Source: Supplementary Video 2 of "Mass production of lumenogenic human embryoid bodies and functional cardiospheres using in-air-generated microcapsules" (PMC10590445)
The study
The authors use triple-jet in-air microfluidics to make hollow, thin-shelled calcium-alginate microcapsules loaded with human pluripotent stem cells (about 20 per capsule). The cells aggregate inside the capsules and are then exposed to mesoderm differentiation medium (Activin A, BMP-4, CHIR99021, VEGF, SCF) for 3 days, followed by medium without these supplements up to day 22. The reporter lines used derive from the human embryonic stem cell line HES3.

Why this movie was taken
It is part of testing the cell aggregates (called cardiospheres) after cardiac differentiation, filmed live inside their microcapsules without electrical pacing. It is brightfield time-resolved microscopy, single panel, with no fluorescent marker shown. The file opens with a title card. Scale bar 100 µm. The exact line, culture day, frame interval and playback speed are not stated for this movie; no clock is visible in the frames supplied, and many frames in the file are repeats.

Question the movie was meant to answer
What, if anything, do the encapsulated aggregates do over time when no external stimulation is applied?

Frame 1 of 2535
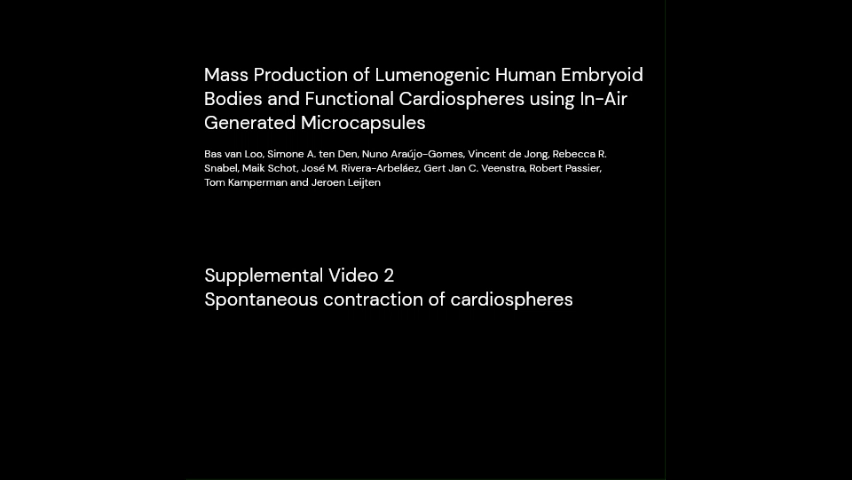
Cardiospheres are small balls of heart-like tissue, grown here from about 20 human pluripotent stem cells enclosed in a hollow alginate shell. The shell keeps each group of cells together while nutrients and growth factors diffuse through it. Activin A, BMP-4 and CHIR99021, which activates Wnt signalling, push the cells toward mesoderm, while VEGF and SCF support cardiovascular progenitors. In other stem-cell cultures, the resulting cardiomyocytes assemble sarcomeres and often beat unpaced, because immature cells have weak resting potassium current and drift to threshold through pacemaker current and calcium cycling. Each action potential opens L-type calcium channels, the sarcoplasmic reticulum releases more calcium, and myosin pulls on actin until calcium is pumped away. Gap junctions can spread the excitation so that a whole aggregate shortens together.

Without external pacing, any rhythmic shortening would have to start within the tissue, and separate capsules would probably keep their own rhythms. Brightfield can reveal such movement, but not voltage, calcium or cell identity.

No cells are visible yet: the opening frame is a title card. It announces spontaneous contraction, but that is the authors' claim, so the aggregates' state and activity remain to be seen.

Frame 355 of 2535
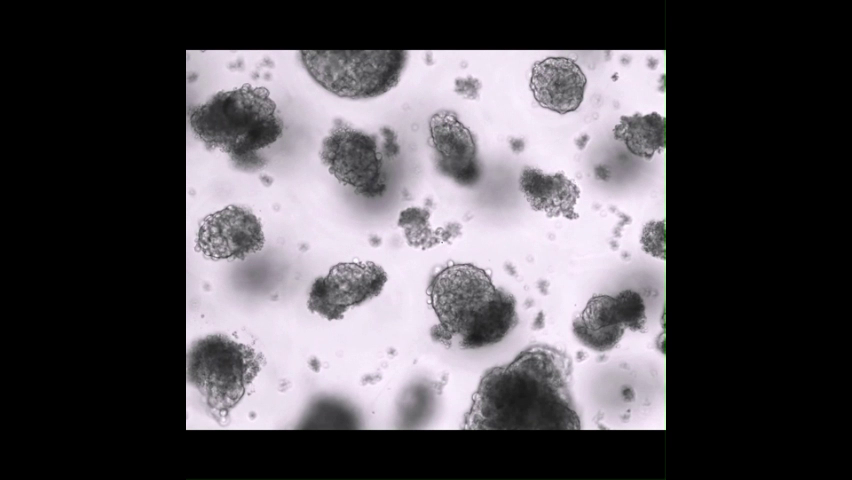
The cells have built separate three-dimensional tissues, now seen for the first time, but a single view cannot show whether any of them beats. Several cardiospheres have a smooth, continuous border around tightly packed cells, as expected when cadherin junctions and cortical actomyosin tension pull cells together. Others have ragged edges of rounded cells, suggesting weaker cohesion or cell death.

Many aggregates join a translucent, rounded part to a dense, dark mass. The dark regions are probably thicker tissue or packed dying cells, both of which block or scatter light; brightfield cannot say which part is cardiac muscle. Small clusters lying between aggregates are probably shed or dead cells, which an alginate shell would retain, although the shells themselves are not clearly visible here.

This variety suggests uneven growth and differentiation. Since contraction needs electrically and mechanically joined cardiomyocytes, beating may be limited to some aggregates or parts of them.

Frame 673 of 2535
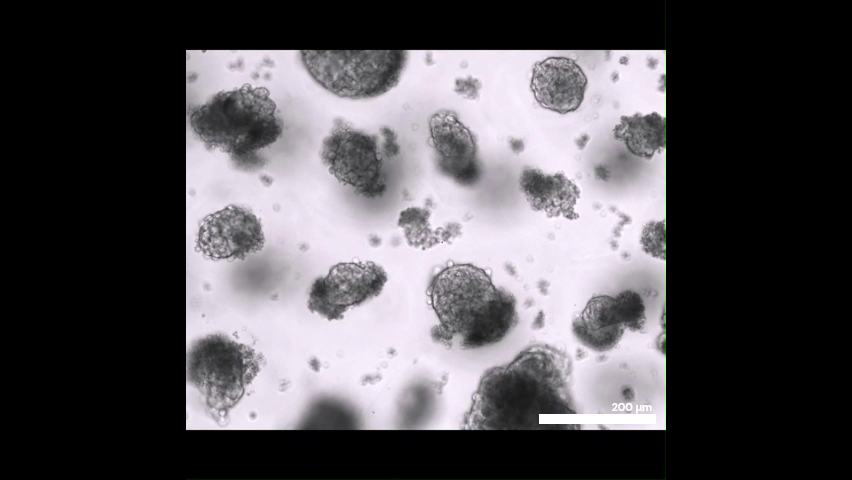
The cardiospheres beat without pacing, each as a brief twitch followed by full recoil, so cardiomyocytes in them are firing and shortening together. The largest smooth one, with a dark mass on its flank, twitches once near frame 581: tissue at the join with that mass moves by about 1.6 µm and the lobe's free border bulges out by about 1 µm. It is largely back in shape within about 25 frames. The elongated cardiosphere twitches near frame 406, and more than ten aggregates twitch at some point in this interval, including the ragged clusters. Most do so at different moments, as expected if each has its own pacemaker cells and no electrical link to its neighbours.

Outward bulging does not contradict contraction. Muscle keeps its volume, so a ball that shortens along one axis, perhaps along the line of sight, widens along another.

By the 200 µm scale bar, the smooth round cardiosphere is about 90 µm across. Oxygen can usually reach the middle of tissue that small, so dark masses to one side are better explained by attached or shed cells, or a thicker lobe, than by a starved core.

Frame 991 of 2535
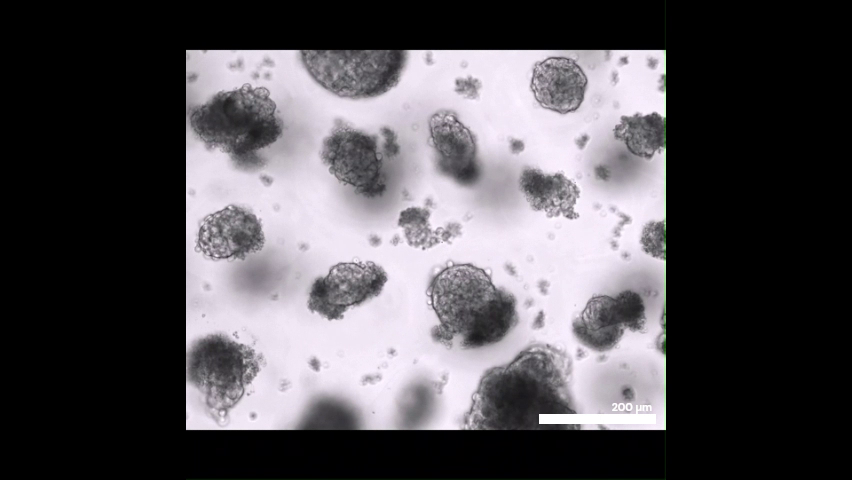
The cardiospheres keep beating, each at its own pace, so excitation arises separately in each tissue. The largest smooth one twitches again near frame 846, about 265 frames after its previous beat, and its border cells follow the same path as before. The elongated one twitches near 691 and 966, a gap of about 275 frames. The smooth round sphere, the two-part aggregates and the ragged clusters also twitch, mostly at other times. If a wave of fluid or a shake of the dish moved them, they would move together; they do not, so the force is their own myosin pulling on actin.

Between beats the outlines return to rest, which implies that calcium is cleared and cross-bridges release completely. Nothing spreads, fuses or breaks up.

A few loose clumps between the aggregates change gradually instead: the one beside the central ragged cluster sharpens from a blur, and one near the smooth round sphere sharpens and then begins to blur. Other loose clumps do not change. These are probably shed or dead cells slowly sinking or rising in fluid, with no beat of their own visible.

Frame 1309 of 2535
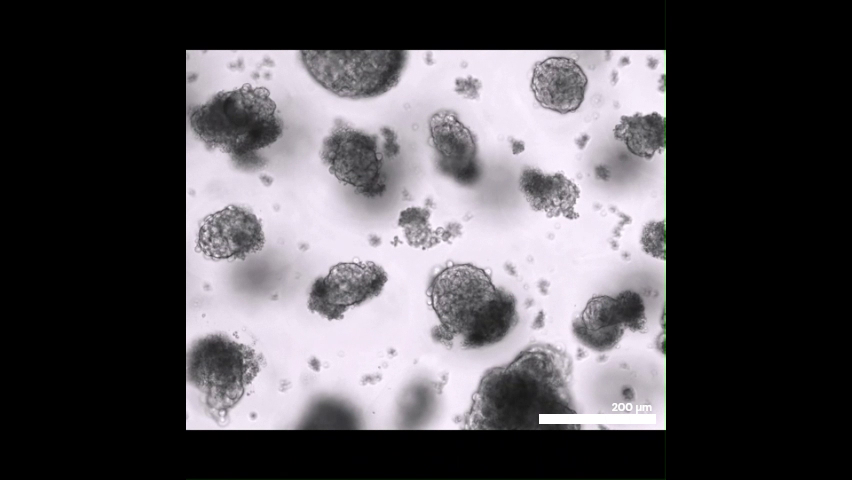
The largest smooth cardiosphere beats twice, near frames 1091 and 1281, and its rhythm is uneven: the gap is about 190 frames, against about 245 to 265 before. A beat that arrives early suggests that its pacemaker cells reach threshold at variable times, or that an ectopic group fires first; the movement cannot tell these apart. The small cells or blebs on its free border are carried outward by about 1 µm with the bulging lobe, while tissue at the join with the dark mass moves furthest. The contractile cells are therefore probably near that join, and the border is pushed passively.

The elongated cardiosphere beats once, near 1241, and the smooth round sphere once, near 1071. Others, including the central ragged cluster, also twitch. Even poorly cohesive tissue can therefore contain cardiomyocytes that shorten together, although its displacements are small.

The size of each aggregate's beat changes little from one to the next, so there is no sign of fatigue or failing calcium release. The loose clump beside the ragged cluster now shows several distinct lobes as it passes through focus, still without twitching.

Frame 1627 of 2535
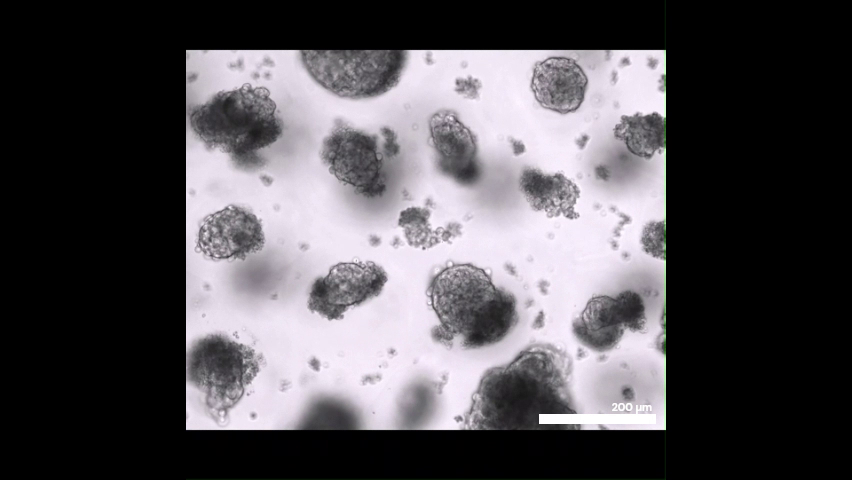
The cardiospheres continue to beat unpaced: the largest smooth one twitches near frame 1526, after a gap of about 245 frames, and the elongated one near 1491. The smooth round sphere, the two-part aggregates and the central ragged cluster each twitch too, mostly at separate moments. The big folded aggregate twitches weakly near 1576, with movement strongest along its edges, so muscle in or under its dense part does deform its thin lobe slightly. Its gaps vary from about 340 to 495 frames, longer than those of its smooth neighbour. Neighbours a few hundred micrometres apart in the same medium therefore keep different rates, which points to differences inside each tissue, such as how many pacemaker-like cells it holds or how well they are coupled.

After each beat the outlines return to rest, so the rhythm leaves no contracture.

The loose clump beside the ragged cluster now blurs again, while another becomes sharp beside the folded aggregate. Each changes gradually and at its own time, which fits passive sinking or rising of shed cells rather than shortening.

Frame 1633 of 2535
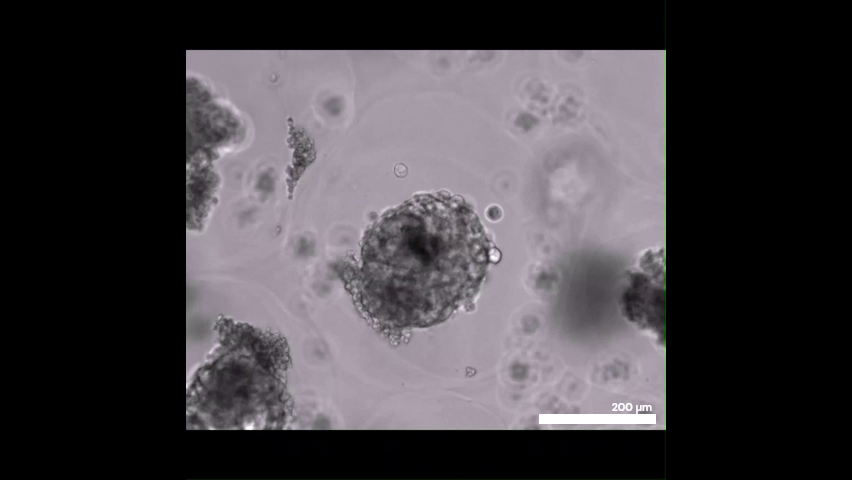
The movie cuts to another set of cardiospheres at a closer view, so the abrupt change is not growth or contraction, and the rhythms seen before belong to other tissue. The central cardiosphere is a compact ball. The 200 µm bar still on screen seems to belong to the previous set, because it would make single rounded cells about twice their usual size; judged against those cells, the ball is about ten cells, or roughly 125 µm, across. If solid, it probably holds about 500–1,000 cells, which from about 20 would take some five doublings, unless aggregates fused.

Faint curved lines surround it at a distance and are probably the alginate shell that was hard to see earlier. The gap between would leave the tissue free to shorten without pulling on the wall. Rounded cells and granular clumps on its border are probably loosely attached or dying cells, and could reveal a twitch beneath them. The dark interior is more likely thicker tissue than a starved core, since oxygen usually reaches the middle of a ball this small. Whether its cardiomyocytes beat cannot be judged from this first view.

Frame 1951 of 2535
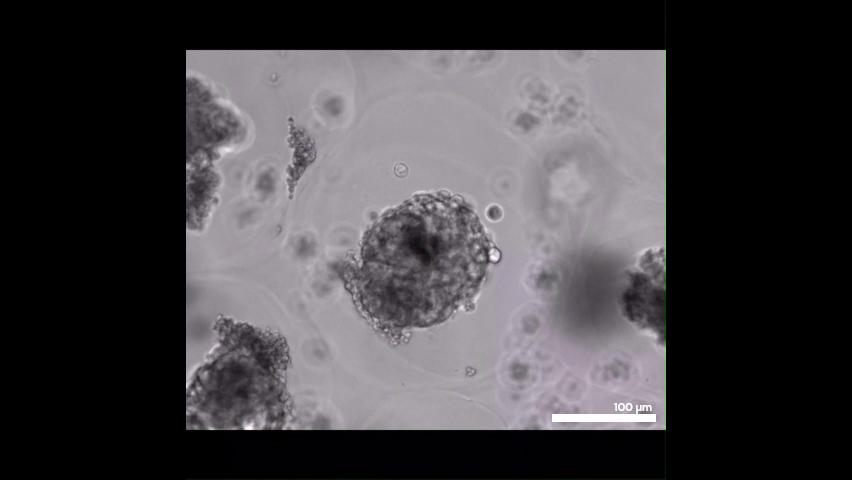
The central cardiosphere contracts once without pacing, near frame 1796. Cells along its crest and along the flank that carries the bright round cell slide toward the arc of border between them, by about 1.5–2 µm, while the dark interior patch shifts slightly the other way. The granular cells on the opposite edge hardly move. Its outline area changes very little, so this beat is a distortion, with one side of the ball shearing against the other, rather than an even squeeze. That suggests cardiomyocytes concentrated or aligned on one side, with less active tissue opposite.

The twitch reaches its peak within about 5 to 10 frames, is mostly undone in another 10 and then settles slowly. This order fits rapid cross-bridge formation after calcium release, followed by slower calcium removal and elastic recoil.

Two neighbours beat at their own times, the paired lobes at the field's edge near 1786 and the one with a granular cap near 1871. The scale label, now 100 µm, confirms a diameter near 125 µm; single round cells measure about 12–14 µm.

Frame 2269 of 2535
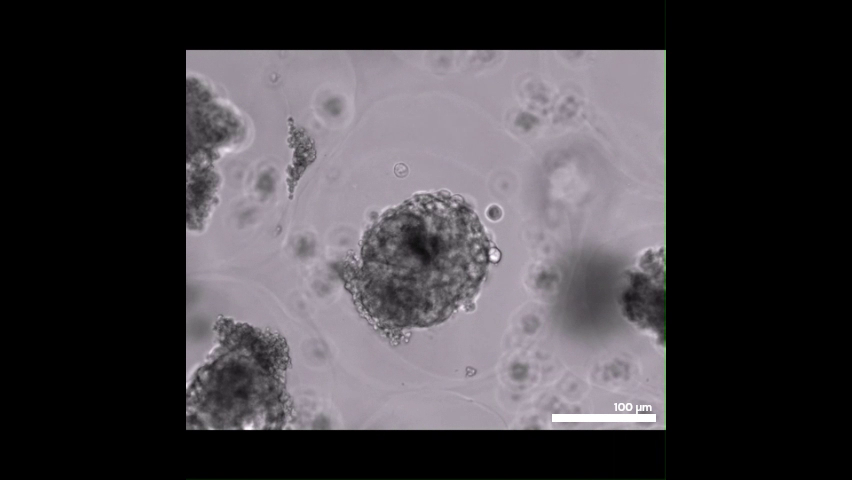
The central cardiosphere beats twice more, near frames 1976 and 2206. The gaps, about 180 and then 230 frames, show that its spontaneous rhythm is irregular. The form of the beat is not: crest and flank again slide toward the same arc of border, by nearly the same distance as before, and the opposite granular edge stays put. A fixed pattern with variable timing suggests that the same group of coupled cardiomyocytes shortens each time, while the moment at which its pacemaker cells reach threshold varies.

The single round cells lying free beside it shift by no more than about 0.2 µm at the peak of a beat, so neither flow nor movement of the whole dish explains the twitch. The attached border cells move because the tissue beneath carries them.

The paired lobes at the field's edge beat near 1961 and 2161, and the neighbour with the granular cap near 2186. The first pair of beats, near 1961 and 1976, falls close together by chance, since the next ones lie about 45 frames apart. Separate capsules are therefore not electrically entrained.

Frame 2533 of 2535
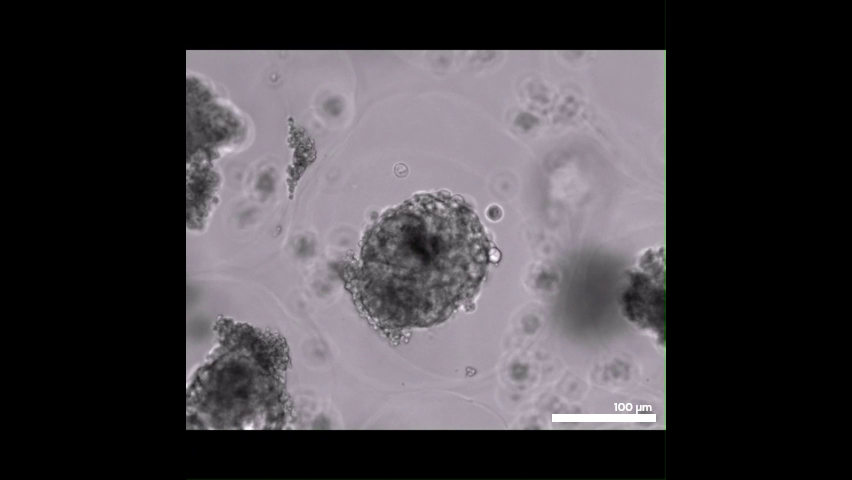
The central cardiosphere beats for a fourth time near frame 2431, about 225 frames after the third, and then recoils to the shape in which the movie ends. Its four beats, spaced by about 180, 230 and 225 frames, move the same parts by nearly the same amount. Calcium release and force are therefore repeatable from beat to beat, and full recoil each time means that no contracture builds up.

The paired lobes at the field's edge beat near 2331 and 2521, at their faster pace of about one beat per 185 frames, and the neighbour with the granular cap near 2476, at its slower pace of about one per 300. Three tissues in one medium thus hold three rates to the end, as expected if each generates its own excitation. The movie shows the mechanical result only. Pacemaker current, calcium cycling, or both could trigger it, and calcium or voltage imaging would be needed to find where each beat starts.

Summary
Cardiospheres are heart-like tissues grown from small groups of stem cells inside alginate shells. The shells retain the cells while nutrients and differentiation factors pass through. Immature cardiomyocytes in other cultures can beat unpaced: membrane currents and calcium cycling trigger action potentials, calcium lets myosin pull on actin, gap junctions spread the excitation, and calcium removal restores the resting shape.

After a title card, the first group of cardiospheres (frames 355 to 1627) beats throughout. More than ten aggregates, from smooth spheres about 90 µm across to ragged clusters, give brief twitches, each on its own schedule. The largest smooth one twitches near frames 581, 846, 1091, 1281 and 1526. In the second group, a compact cardiosphere about 125 µm across beats near 1796, 1976, 2206 and 2431, and two neighbours beat at other times. The movements are small, about 1–2 µm, and the tissue rests most of the time. A few loose clumps pass slowly through focus without twitching. No clock gives real durations.

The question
Yes: with no external stimulation, the encapsulated aggregates contract spontaneously and repeatedly, and recoil fully between beats. In the central cardiosphere of the second group, attached border cells move by about 1.5–2 µm at the peak of a beat, while free cells beside it shift by no more than about 0.2 µm. Drift, flow or flicker cannot explain that difference. Neighbours differ in rate, from about one beat per 185 frames to one per 390 among those measured, and most gaps are uneven, so each tissue sets its own rhythm and the capsules are not entrained. The movie does not show which current or cell starts a beat. In the authors' calcium movie of unpaced cardiospheres, one of six tissue regions compared fired large transients, at irregular intervals, yet all six followed pacing. Excitable tissue therefore need not have a strong pacemaker.

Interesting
First, the beat may be slow. The authors' calcium movie shows transients 60 frames apart under 0.5 Hz pacing, so it plays 30 frames per second in real time. If this movie does too, which is a guess, the central cardiosphere beats about every 6–8 s, against a mean of 1.3 Hz in hES-cell-derived beating clusters elsewhere (PMC6773847). Temperature, maturity or few pacemaker cells could explain this. Recording with a clock at 37 °C, with and without blocking pacemaker current, would test it.

Second, contraction is uneven within an aggregate. In the central cardiosphere crest and flank slide toward the same arc of border while the opposite granular edge stays still (frames 1786 to 1806), and in the largest smooth one movement is greatest where the lobe meets its dark mass (frames 571 to 591). I am confident of the pattern. That it maps where cardiomyocytes lie is probable, but non-muscle tissue can also be dragged along. Troponin T staining after filming the same aggregate would test it.

Third, a small cell clump in the second group has one nearly straight side near a faint curved line, probably a shell (frames 1951 and 2533), and shows no beat of its own. The cells may be resting or pressed against alginate, but depth could mislead, so confidence is low. Confocal imaging of labelled shells, with viability staining, would test contact and survival.

